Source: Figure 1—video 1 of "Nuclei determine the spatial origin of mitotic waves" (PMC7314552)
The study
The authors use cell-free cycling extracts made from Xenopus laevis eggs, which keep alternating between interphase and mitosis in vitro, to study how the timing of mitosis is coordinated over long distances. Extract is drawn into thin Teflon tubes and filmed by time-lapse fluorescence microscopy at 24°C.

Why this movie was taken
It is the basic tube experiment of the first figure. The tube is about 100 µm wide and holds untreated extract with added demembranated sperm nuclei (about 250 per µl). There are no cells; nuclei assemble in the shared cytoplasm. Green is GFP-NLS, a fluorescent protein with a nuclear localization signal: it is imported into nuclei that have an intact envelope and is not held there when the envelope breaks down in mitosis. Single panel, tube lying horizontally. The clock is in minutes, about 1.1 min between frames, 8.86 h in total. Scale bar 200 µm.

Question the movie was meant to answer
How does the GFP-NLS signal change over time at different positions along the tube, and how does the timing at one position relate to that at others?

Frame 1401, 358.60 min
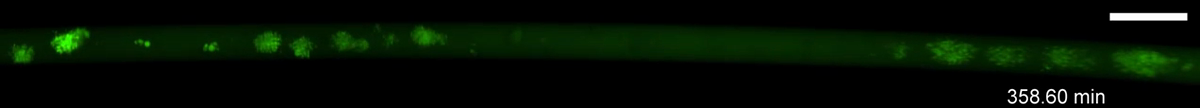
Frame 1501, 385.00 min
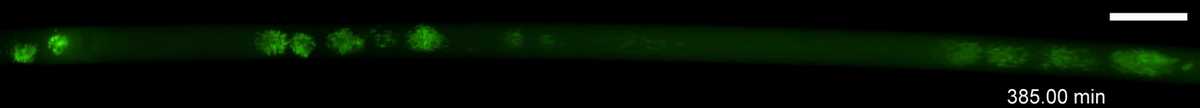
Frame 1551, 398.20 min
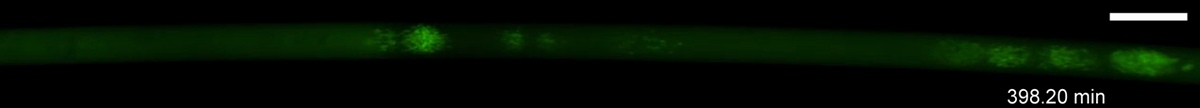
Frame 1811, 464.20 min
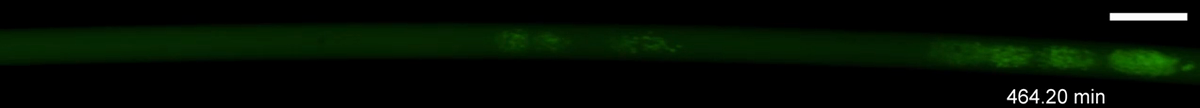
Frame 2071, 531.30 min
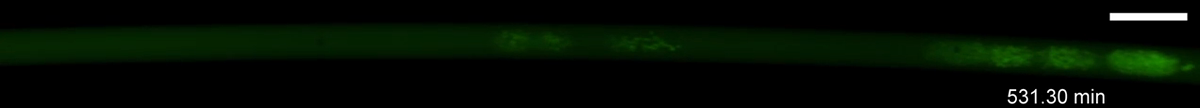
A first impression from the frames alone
Extract freezes as four alternating territories, with mitotic entry and mitotic exit both stalled. The notes describe two final territories, but the frames show four. The left part has no importing nuclei. A middle band about 450-500 µm long holds three patchy nuclei. A stretch of roughly 650 µm has none, and the right-hand group is filled. The empty stretch is not nucleus-free: the small nucleus, bright compact body and faint bodies there emptied at about 344-358 min and never refilled by 531 min. The large nucleus just to their left emptied by 337.7 min and was faintly back by 379.5 min. The sharpest reading (inference) is that the tube preserves a snapshot of a wave train: the newest entry front stopped left of the pair after about 411 min, the exit (refilling) front of the previous round stopped just right of centre at about 380-400 min, and that round's entry front stopped in the right-hand group. Loss of both transitions within a short time would suggest a shared cause such as energy failure or weakened Cdk1/APC/C switching, or pinning of both states. The gap bodies were mostly small, so failure to detect weak import is a real alternative.

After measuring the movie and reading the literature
Dying extract freezes mid-wave into four alternating zones
In one tube of egg extract that stopped cycling, the last waves halted part-way along, leaving two zones of filled nuclei alternating with two zones whose nuclei had emptied and did not refill for about two hours.

First, the limits. This is one tube, and it shows only GFP-NLS. Whether the empty zones are mitotic, and why cycling stopped, cannot be tested here. No other movie opened (0 of 5; one usable) repeats the pattern.

What is seen is firm. This egg extract cycles for over six hours, then stops in four zones: an empty left zone of about 1.3 mm, a filled middle band of about 490 µm, an empty gap of about 640 µm and a filled right-hand group. The zones do not change from about 412 to 531 min.

The gap is not free of nuclei. Four of four nuclei tracked there emptied in sequence between 343 and 368 min and never refilled. One round earlier they were at least as bright as the dimmer middle nucleus; afterwards they equal background. The first reader's main doubt, failed detection, is answered.

The zone edges match where fronts ended. The newest emptying wave last acted at 425 px, 412 min, and seven of seven left nuclei stayed empty. Refilling after the older wave last occurred at 650 px, 384 min, after its delay had grown from 27-32 min to 39, 45 and 46 min. The older emptying wave slowed from about 20 to 3 µm/min at the right-hand group and halted by 390 min, leaving one nucleus partly drained beside four that stayed filled.

The best reading is a snapshot of waves caught as the oscillator ran down. Several measurements complicate it. The stop came about 20 min earlier on the right than on the left. Two small left-hand bodies emptied out of order. Refilling is timed through import, so slower import would also lengthen the delay. Continued import near the gap rests mainly on one nucleus, at 650 px, which gained texture to at least 440 min; the pair's rise may partly be GFP spreading from the left, and the right group was flat. Failure to rebuild envelopes after mitosis is therefore a serious rival to mitotic arrest. Pinning is possible, but nothing moved anywhere after 412 min, which favours run-down.

The paper's kymograph of this tube ends at about 360-370 min, and the text I read does not discuss the end state; the last 40% was not read. Its supplement plots two of eight other tubes with one-sided last refilling, without comment. The nearest opened paper, Guan et al., has slowing and arrest in either of two states, but in separate droplets. What remains new is both states side by side, with edges at halted fronts, in one tube.

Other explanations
1. Gap bodies too faint to detect: about 5%. 4 of 4 were as bright as the dimmer middle nucleus or brighter one round earlier and now equal background.
2. Empty zones have left mitosis but cannot rebuild envelopes or start import: about 30%. For: lag is measured through import, so slow import mimics a slow exit. Against: one nucleus (650 px) refilled from 384 min and kept gaining to at least 440. Not excluded.
3. True pinning, with the medium still able to switch: about 15% as main cause. For: slowing from about 20 to 3 µm/min and a halt in one nucleus group while the left still emptied. Against: no event anywhere after 412 min, so the medium was probably no longer active. Needs re-energising or model tests; not run.
4. Apoptotic or lytic wave on the left: about 5%. The last front starts in the established pacemaker area about 110 min after the previous one and stops; no marker test possible.
5. Bleaching, focus, drift, frozen frames: below 3%.

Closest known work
Nearest opened paper: PMC5922972 (Guan 2018, passages read). Same: extract cycles slow down; the energy-depletion model has stable low-cyclin and high-cyclin states, and extracts with high cyclin B arrest in mitosis. Differs: separate droplets; in the passages read, no fronts and no two end states side by side. Left as new: both states coexisting in one continuous tube, with zone edges at halted fronts (n = 1).
PMC7314552 (source, opened): same movie, end state not discussed in the part read; partial last refills plotted in Fig 1-supp 3.
PMC7755385: only the search opening read (passage lookup returned no match).
PMC11237086: only the abstract opening read; wave speeds robust, slowing at extreme cytoplasmic concentrations.
Five searches gave no paper on halted entry and exit fronts; a limited search.

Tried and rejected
- Hidden weak import in the gap: nothing found against the empty left zone; the same measure finds the dim middle nuclei.
- Tube-wide import loss by 400 min: disfavoured by one nucleus (650 px) still gaining to 440 min; not excluded elsewhere.
- Single simultaneous shutdown: disfavoured, right stopped by about 390 min, left at 412 min.
- Diffuse GFP as a state readout: not usable, it mainly reflects release and spreading.
- Repeats in the DNA, importazole and microtubule movies: no readable nuclear end state.

